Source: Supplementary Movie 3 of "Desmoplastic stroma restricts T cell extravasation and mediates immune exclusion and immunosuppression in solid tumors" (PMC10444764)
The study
The authors treat mice bearing pancreatic tumours with CAR T cells aimed either at FAP, a protein on a subset of cancer-associated fibroblasts, or at mesothelin, a tumour-cell antigen, and compare how the T cells behave in the tumour.

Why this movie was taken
It is one of a set filming T cells in different tumour regions on different days after treatment. 4662 mouse pancreatic tumour cells were grown under the skin of C57BL/6 mice; the mice received FAP-CAR T cells intravenously, and the tumour was removed 4 days later, cut into 500 µm live slices and filmed by two-photon microscopy. The supplement labels this field tumour stroma. Green: EGFP, FAP-CAR T cells. Cyan: mCerulean, tumour cells. Magenta: anti-CD90.2 antibody, used to label stromal cells. Collagen (second harmonic, grey) was also recorded in the study; whether it is included here is unsure. Single panel, maximum projection of a 70–90 µm z-stack (5 µm steps). 20 frames; no clock printed, frame interval unsure. Scale bar 100 µm.

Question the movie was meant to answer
Where are the FAP-CAR T cells relative to stromal and tumour cells at day 4, and do they move, and how?

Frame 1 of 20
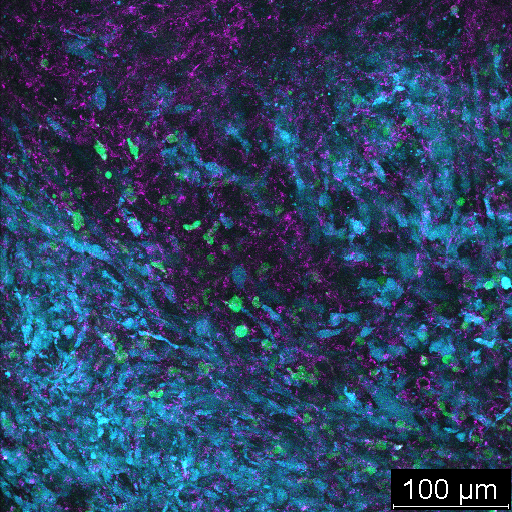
This slice keeps alive a piece of pancreatic tumour in which mCerulean-expressing carcinoma cells share space with CD90.2-labelled stroma, including fibroblasts. In such tumours, FAP-expressing fibroblasts are thought to help keep T cells away from cancer cells [PMC6364920], partly through the matrix they lay down. The EGFP T cells carry a receptor against FAP, so their targets should be a subset of the fibroblasts rather than the tumour cells; FAP itself is not labelled, and CD90 is only a proxy that T cells can also carry. The movie asks whether these T cells, four days after infusion, crawl through the stroma, stop on target cells or spread among tumour cells.

The T cells lie scattered through the tissue, so most have probably left the blood, although vessels are not labelled. Many, including most of the brightest, lie in a CD90-rich tract between two dense tumour-cell territories, where tumour cells are sparse. Others, often dimmer and perhaps deeper, sit among tumour cells, so the T cells are not confined to stroma, although overlap in this projection does not prove contact. Several are elongated or irregular, as crawling T cells often are, while others are round, which could mean arrested, dividing or dying. A few form clusters, possibly around targets or after division. Motility cannot be judged from one frame.

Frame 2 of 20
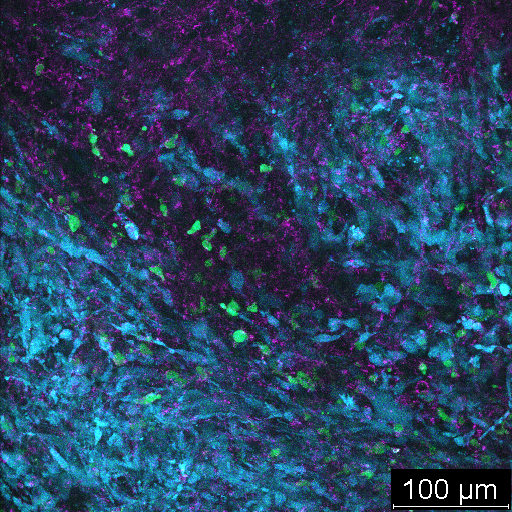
The FAP-CAR T cells are alive and motile, but unequally so. Tumour cells and CD90-labelled stroma shift together by about 4 µm, which is slice drift, so only T-cell changes beyond that count. In the stromal tract, one spindle-shaped T cell stretches into a two-lobed form, its spindle-shaped neighbour becomes compact, and a curved cell reorients. These changes fit amoeboid crawling, in which actin at the front and myosin contraction at the rear reshape the cell, perhaps as it probes fibroblasts or squeezes through matrix. A bright T cell has appeared at the tract's tumour-facing side; it may have crawled in or risen from outside the imaged depth.

Other T cells merely drift with the tissue, including the large round one and a cluster near tumour cells. They may be held on targets, confined or unhealthy. The round cell's irregular neighbour also keeps its place but pushes out a short lobe, so a T cell that is not travelling can still be active. Among tumour cells near the edge of the field, a rounded T cell seems to have elongated and shifted about a cell diameter, so motility is not restricted to stroma. One interval cannot show directed migration or killing.

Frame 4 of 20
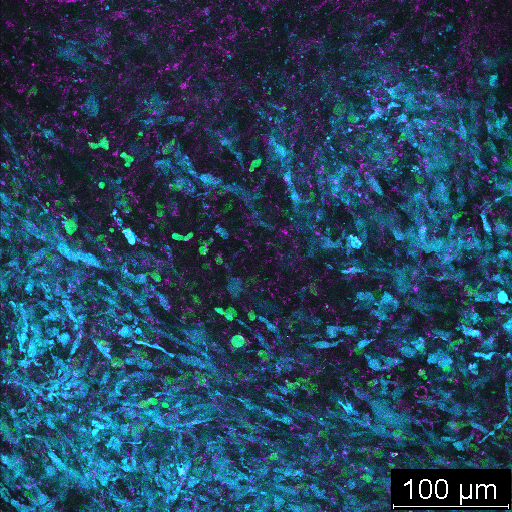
Over two intervals the FAP-CAR T cells explore locally rather than stream in a shared direction, with brief pauses and shape changes. Against the tissue drift, a T cell in the CD90-rich tract stretches into a waisted form and advances roughly 8 µm, probably squeezing its stiff nucleus through a matrix gap. The formerly two-lobed cell rounds up, then re-extends crosswise, as if choosing a new front. The T cell at the tract's tumour-facing side crawls about 10 µm into the tract, then slows to about half that as it stretches, so it was not held at the border.

A T cell in the other tumour-rich area crawls about 15 µm away from a bright mCerulean cell and branches as it dims, perhaps moving deeper. It was evidently not anchored there, as expected if that cell lacks FAP.

Beside aligned tumour cells, an elongated T-cell body resolves into rounded bodies: separating neighbours, division or fragmentation are all possible. The large round T cell stays put, while its irregular neighbour withdraws its lobe and then pushes it out again on the same side, a repeated probing that leaves the cell body in place.

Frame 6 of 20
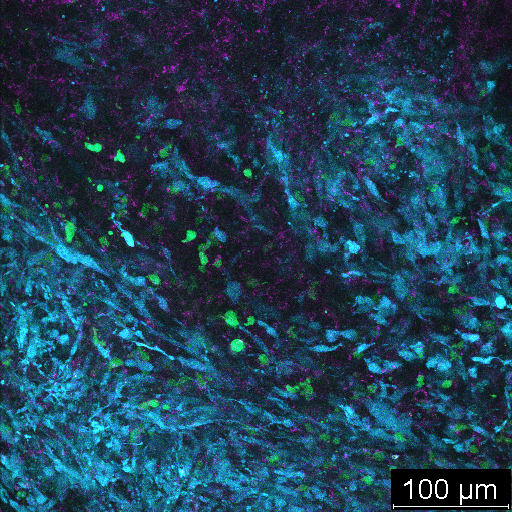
Motility now clearly crosses tissue compartments, with the FAP-CAR T cells moving in bursts separated by retraction and rounding. After allowing for slice drift, what appears to be one T cell in outlying CD90-rich stroma crawls about 22 µm, turning on the way so that it ends nearly 20 µm from its start. The branched T cell among the other tumour cells first holds position, then withdraws its branches and advances about 15 µm farther from the bright mCerulean cell. Competing protrusions probably stall a T cell until one front wins and myosin pulls in the rest. Its renewed brightness suggests it has risen within the slice.

In the tract, a curved T cell shortens and shifts, while the tumour-facing one rounds up early and then stays nearly still. The large round cell's neighbour again loses its protrusion, so that extension was a probe rather than the start of travel. Beside aligned tumour cells, the paired bodies appear joined, then distinct again, favouring close neighbours over fragmentation. Tumour cells show no obvious loss, and unlabelled FAP leaves fibroblast engagement unresolved.

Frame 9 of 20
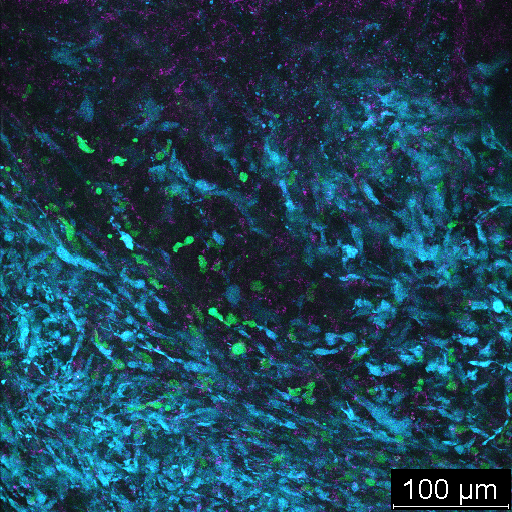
The FAP-CAR T cells now make long excursions, still in bursts, each cell on its own schedule and with no shared heading. At the tract's tumour border, a dim T cell elongates and crawls along the border, apparently covering about 35 µm, some 23 µm of it in the last interval. It passes just below a bright, spindle-shaped mCerulean cell without stopping, as a searching cell with no strong hold there would. In outlying stroma, the T cell that had travelled earlier turns back over about 20 µm, which suggests local patrolling rather than departure.

Beside the large round cell, the irregular neighbour's protrusion returns, brighter, and reaches about 14 µm into the CD90-rich tract while a dimmer body stays behind; this could be one cell stretching or a second, overlapping one. Another tract T cell extends, shortens, then stretches into a dumbbell, consistent with repeated probing of tight matrix gaps. A two-lobed T cell holds its position, then becomes a spindle and shifts roughly 8 µm beyond drift.

Among tumour cells, the formerly branched T cell, now compact, apparently jumps about 15 µm in one interval, dims and then lingers over an mCerulean cell. It may lie above or below that cell, so this is not evidence of targeting. Tumour architecture remains intact, with no visible killing.

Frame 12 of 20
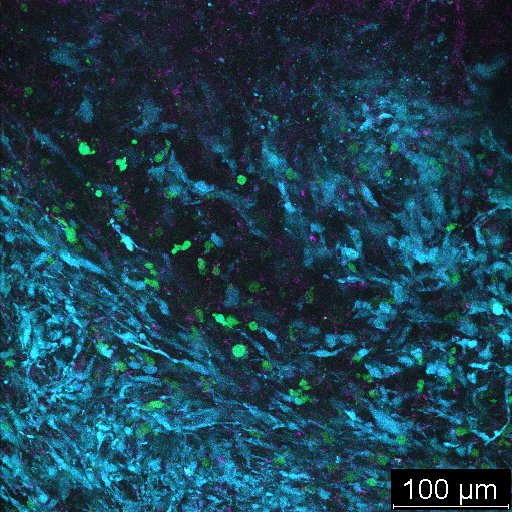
The FAP-CAR T cells slow during this stretch, mostly retracting and pausing, so they remain alive and restless but cover little ground: the share moving more than about 5 µm per interval falls from nearly a fifth to a few per cent. In the CD90-rich tract, the bright T-cell body that had extended away from its dimmer neighbour pulls back about 7 µm within one interval and then stays beside it, so that extension was a probe rather than a departure. The spindle-shaped cell also contracts into a rounded body with a small protrusion, while the dumbbell-shaped cell bends but holds its place.

At the tract's tumour border, the T cell that had been crawling along it covers about 12 µm more and then stalls beside another that has shortened. Among aligned tumour cells, the elongated T-cell body and its small round companion become one compact body, by contraction or overlap. Rear contraction after a failed protrusion, adhesion to a target, or declining conditions in the slice could explain such stalls. Some long mCerulean processes look sharper, but this may be a slight depth shift; no tumour-cell death is evident.

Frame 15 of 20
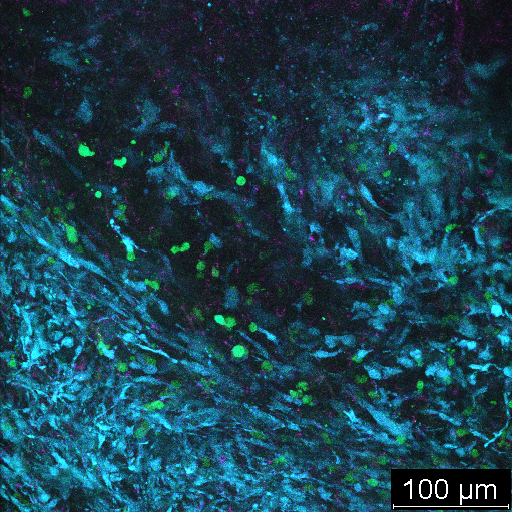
The FAP-CAR T cell that had stalled at the tract's tumour border turns round and crawls back the way it came, leaving its neighbour, which stays put. Beyond tissue drift it covers about 13 µm in the first interval, then roughly 5 µm, and finally stops elongated against the lower end of the bright spindle-shaped mCerulean cell it had earlier passed. That stall was therefore a reversible pause, not lasting capture on a target. As it arrives, that end of the tumour cell becomes blunter and the bright body about 3 µm shorter. The T cell may be indenting it, or the tumour cell may be withdrawing for its own reasons; it keeps its mCerulean, so this is not evidence of killing. The new stop could be obstruction, adhesion or engagement of an unlabelled FAP-positive fibroblast, and the two cells may lie at different depths.

Elsewhere the T cells mainly reshape in place. A cell farther along the border loses its thin trailing process and becomes compact, probably through rear contraction, while the dumbbell-shaped cell holds its position. In the other tumour area, a T cell comes into view beside the bright mCerulean cell near the field's edge and remains there. Beside the large round cell, the bright and dimmer bodies become two compact shapes, which favours two T cells over one stretched cell.

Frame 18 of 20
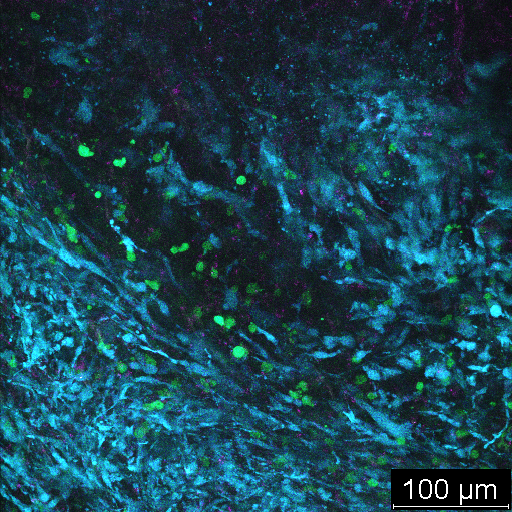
The FAP-CAR T cells are now mostly stationary: those in the CD90-rich tract hold their places and largely their shapes. The one that had stopped against the bright spindle-shaped mCerulean cell is still there, so that stop has lasted longer than a brief probe. The tumour cell keeps its blunted end and its mCerulean, with no sign that the membrane has given way. The main traveller is a T cell in outlying stroma, which crawls about 8 µm over the first two intervals and then pauses while its neighbour stays put.

Among tumour cells across the tract, T cells reshape more than they travel. One T cell that has stayed in place since the start, with small EGFP-positive specks always beside it, stretches into a beaded line, which could be a body strung through tight gaps or slow fragmentation. The once-branched cell that had settled over tumour cells dims, then returns flattened, probably having shifted in depth. Such widespread stalls, in stroma and tumour areas alike, could reflect local confinement, adhesion or declining conditions in the slice; continued reshaping shows that some cells are still active, but unlabelled FAP leaves target engagement untested.

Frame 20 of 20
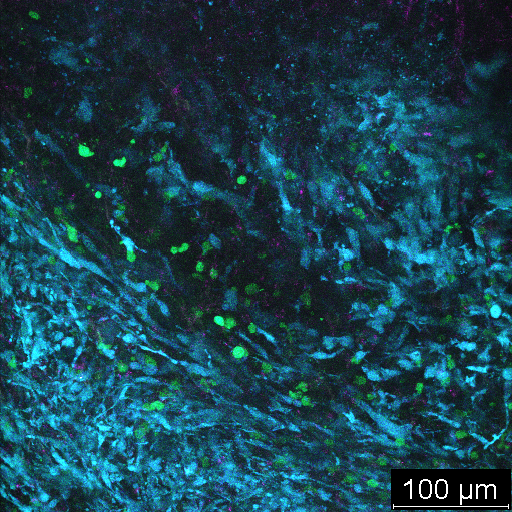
The FAP-CAR T cells end the movie largely parked and reshaping in place, with little net travel beyond tissue drift. In the CD90-rich tract, the dumbbell-shaped cell and its neighbours hold position, and the T cell against the bright spindle-shaped mCerulean cell remains there, its apparent partner blunted but still mCerulean-filled. Among tumour cells, a compact T cell becomes two-lobed without advancing, probably because its actomyosin cortex is still active. The one that had returned flattened dims again, consistent with small movements in depth.

The beaded T cell has not pulled back into one body. Because it has shed or carried small specks from the start and never travelled, slow fragmentation is somewhat more likely than passage through tight gaps, though this is not proof of death.

Across the movie, T cells occupied both stroma and tumour areas and made uncoordinated excursions, mostly of 8–15 µm per interval and once of about 35 µm over three, before falling almost still in both compartments. Matrix confinement, adhesion to fibroblasts or a slice losing vigour could produce this; without labelled FAP, or visible target killing, the movie cannot distinguish them.

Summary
FAP-CAR T cells are engineered to recognise FAP-positive fibroblasts, which help build the matrix around pancreatic tumour cells. At day 4 they lie in a CD90-rich stromal tract and among mCerulean tumour cells (frame 1). No clock is printed, so times are frame numbers. Through about frame 9, individual T cells crawled in bursts, typically 8–15 µm per interval, stretching, branching and becoming waisted as they probably squeezed through matrix, then rounding up and pausing. They shared no heading, and some doubled back. One ran about 35 µm along the tumour border (frames 6–9), passing a bright tumour cell, stalled by frame 11, returned in frames 13–14 and stayed against that cell through frame 20. From about frame 10 retraction and pausing took over, and by frame 16 almost all T cells were nearly still. Slice drift was largest at the start, about 4 µm in the first interval, and had nearly ended by frame 12. Tumour-cell territories kept their architecture. CD90 signal faded strongly, so "CD90-rich tract" in later notes means the region identified early; the fading alone does not show that stromal cells were lost.

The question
Partly answered. Frame 1 shows FAP-CAR T cells in both compartments, with most of the brightest in the stromal tract or at its tumour border and others overlapping tumour territories. They do move: frames 2–9 show intermittent, uncoordinated crawling with repeated shape changes, and frames 12–14 show a stalled cell restarting. Frames 15–20 show mostly local reshaping and arrest. Speed is unknown without the frame interval. Projection cannot prove contact, FAP is unlabelled, and fading CD90 makes late stromal contacts unreadable. Fibroblast engagement, killing and entry into tumour areas because of stromal change therefore remain untested in this field.

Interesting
First, T cells became rounder and far less motile from about frame 10: the share moving more than 5 µm per interval fell from roughly 15–20% to 3% or less. The study's day-4 border field (Supplementary Movie 4) slows over a similar range of frames, without the large early drift, so the cause is probably not peculiar to this field. Declining health or oxygen in the slice, or laser exposure, fits that; elsewhere, tumour T cells move very slowly at low oxygen [PMC6423744]. Target-induced arrest or confinement is not excluded. Compare non-targeting T cells at the same day, FAP-deficient hosts and lower laser exposure, with calcium and viability reporters.

Second, CD90 label fell by about half by frame 5, in the tract and the tumour area alike, while EGFP and mCerulean remained visible. It also fades, more slowly, in the study's control-T-cell field (Supplementary Movie 1), so FAP-CAR killing is not needed to explain it. Bleaching is most likely; antibody loss, internalisation or stromal damage is possible. Re-stain after filming, use a genetic fibroblast reporter with a death dye, and compare unilluminated areas.

Third, a T-cell cluster near the tumour border persisted from frame 1 to frame 20 and resolved into rounder bodies. It could mark a FAP-positive niche, local proliferation or physical trapping. Persistence is well supported, the explanation is a guess. FAP and collagen staining of the same field, plus a division reporter, would separate these.

Fourth, the tumour cell met by the returning T cell became blunter and about 3 µm shorter at frame 14 and stayed so. The coincidence is clear, but indentation, a depth effect or the tumour cell's own retraction could explain it, and it kept its mCerulean. Full z-stacks with a membrane-integrity dye would tell.

